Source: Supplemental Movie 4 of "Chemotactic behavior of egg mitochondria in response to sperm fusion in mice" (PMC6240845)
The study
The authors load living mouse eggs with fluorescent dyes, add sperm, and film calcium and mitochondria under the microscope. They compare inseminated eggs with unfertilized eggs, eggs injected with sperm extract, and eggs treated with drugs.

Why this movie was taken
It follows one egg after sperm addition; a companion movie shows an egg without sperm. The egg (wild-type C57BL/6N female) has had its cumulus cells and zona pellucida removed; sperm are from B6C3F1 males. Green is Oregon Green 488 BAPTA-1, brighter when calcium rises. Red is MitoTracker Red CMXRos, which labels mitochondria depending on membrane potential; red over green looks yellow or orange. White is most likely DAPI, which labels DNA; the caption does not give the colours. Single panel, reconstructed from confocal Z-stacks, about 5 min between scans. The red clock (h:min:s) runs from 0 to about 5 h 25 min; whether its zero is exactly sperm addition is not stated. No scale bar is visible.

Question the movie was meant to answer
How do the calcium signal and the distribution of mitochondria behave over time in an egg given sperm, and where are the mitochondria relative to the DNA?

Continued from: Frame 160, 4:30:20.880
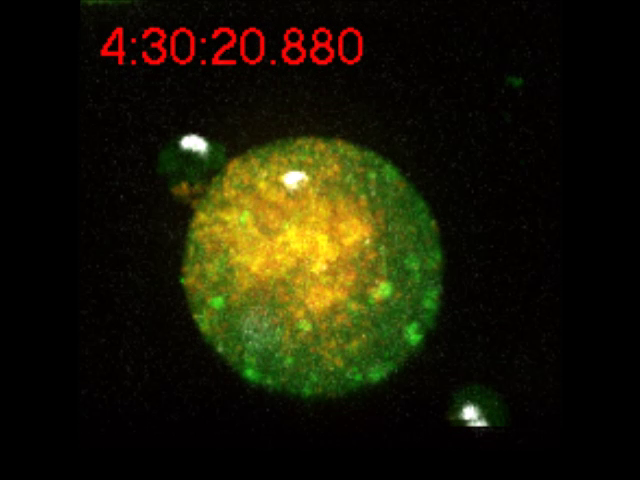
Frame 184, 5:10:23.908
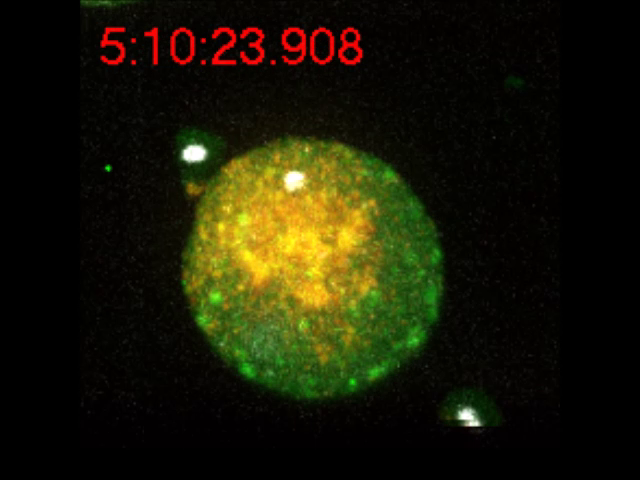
The egg is probably still enlarging its paternal pronucleus as it settles into interphase. The sperm chromatin remains a rounded area with little MitoTracker, and its DNA signal becomes fainter and more even by 5:10, as expected if the same DNA spreads through a swelling nucleus. No envelope or nucleoli are resolved, and slow dye bleaching could add to the fading.

Mitochondria stay in the center and toward the polar-body side, but their broad band breaks up again into adjoining dense patches. They still form no ring around the sperm chromatin, and the maternal DNA stays hidden among them.

The second polar body changes most: its cytoplasm narrows from about 4:55, and its DNA, once at the outer edge, is surrounded by cytoplasm by 5:00-5:10. The egg's surface features move little meanwhile, so the polar body is probably turning or contracting by itself, which favors a closed or very thin bridge. No egg-wide calcium transient was sampled, which would fit oscillations ending near pronucleus formation, though brief pulses could be missed.

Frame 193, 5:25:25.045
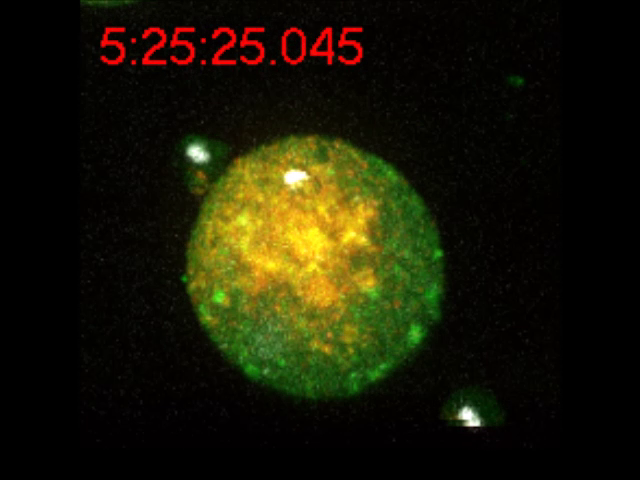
The egg looks like an early zygote settling into interphase, with little further change. Its sperm chromatin remains a faint, rounded, mitochondria-poor area of about the same size, so a paternal pronucleus is still likely, but no envelope or nucleoli are resolved and growth is not evident over these 15 min.

Mitochondria stay in the central cytoplasm and toward the polar body, their dense patches blending slightly. They still form no ring around the sperm DNA. The maternal DNA is no longer visible above the background among them, so a maternal pronucleus cannot be confirmed.

The second polar body's DNA turns dimmer and grainier by 5:15 and stays so, through loosening or turning. By 5:20-5:25 its faint cytoplasm surrounds the MitoTracker spots near the egg, so these are probably a few mitochondria it inherited rather than a separate fragment.

No calcium transient was sampled. Across the movie, two large recovering rises were caught, plus small egg-wide rises at 1:45 and perhaps 2:20 that suggest missed pulses. The first large rise left the mitochondria in place, whereas the second, at 3:05, was followed within 15 min by their inward gathering, when both chromatin sets were also loosening. Calcium alone is therefore not enough, and the state of the egg at meiotic exit probably decides the response.

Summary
A mouse egg waits in metaphase II until a fused sperm drives calcium release and restarts meiosis. This egg's calcium rose at 10 min and had recovered by 15 min. From 40-50 min one sperm's chromatin loosened at the mitochondria-poor cortex, making fusion likely. The maternal chromatin separated into two patches by 1:15, turned toward the surface by 1:35, and its outer set crossed the egg's outline around 1:55-2:00 into the second polar body, although closure of the bridge was never resolved. The sperm chromatin meanwhile became compact. At 2:35-3:00 a probable fertilization cone rose over it, and mitochondrial clusters collected against its inner side.

Meiotic exit then looked abrupt. Calcium rose again at 3:05 and recovered by 3:10, when the cone had flattened and the sperm chromatin had moved inward. By 3:20 both chromatin sets had spread and mitochondria had gathered centrally, probably as microtubules rearranged. By 4:30 the sperm chromatin occupied a rounded, mitochondria-poor area, probably a paternal pronucleus, which persisted to 5:25. No envelope was resolved, and the maternal DNA faded from view after about 4:05.

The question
The movie answers partly. Calcium shows two large, recovering, egg-wide transients (10 min and 3:05) and small rises at 1:45 and perhaps 2:20, so 5-min scans missed pulses and cannot give frequency or shape. Mitochondria did not regroup after the first transient. They gathered inward within 15 min of the second: the ratio of central to peripheral MitoTracker rose from about 1.8 to 2.7 between 3:10 and 3:20 and the central mass persisted. They crowd the maternal chromatin throughout the time it can be seen. They are sparse around the sperm DNA at first, reach its inner side from 2:25 to 3:20 without encircling it, and are thin over the likely pronucleus. In the paper's companion movie of an egg whose metaphase plate persists for 8 h, mitochondria show no such central gathering, while an egg that completes meiosis in another movie gathers them strongly. This ties the gathering to egg activation, but one egg of each kind, and brightness that mixes mitochondrial mass with potential, cannot show that calcium or the sperm itself moves them.

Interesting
1. The second polar body receives few labelled mitochondria (2:15, 5:25), although they crowd the spindle that formed it. The egg may actively retain them for the embryo. I am fairly sure of the asymmetry, but low membrane potential could hide some. A potential-independent mitochondrial marker, with actin or microtubules perturbed after anaphase begins, would test this.

2. The sperm chromatin spreads (0:50-1:10), becomes bright and compact (2:15), then spreads again (3:20), and the maternal chromatin loosens in that same last step. Cytoplasmic cell-cycle state may control both sets, the cone and the mitochondria together. I am moderately sure, since rotation alters shape. Three-dimensional volume measurements with labelled histones and a CDK1 activity reporter would test it.

3. Oregon Green-bright spots become more prominent, especially near the mitochondria-poor cortex, between 0:00 and 3:20, and persist to 5:25. They could be vesicles retrieving membrane after exocytosis, or dye trapped in organelles. I am unsure of their identity. A membrane-uptake dye, and a calcium-insensitive dye in eggs with and without sperm, would help distinguish these.

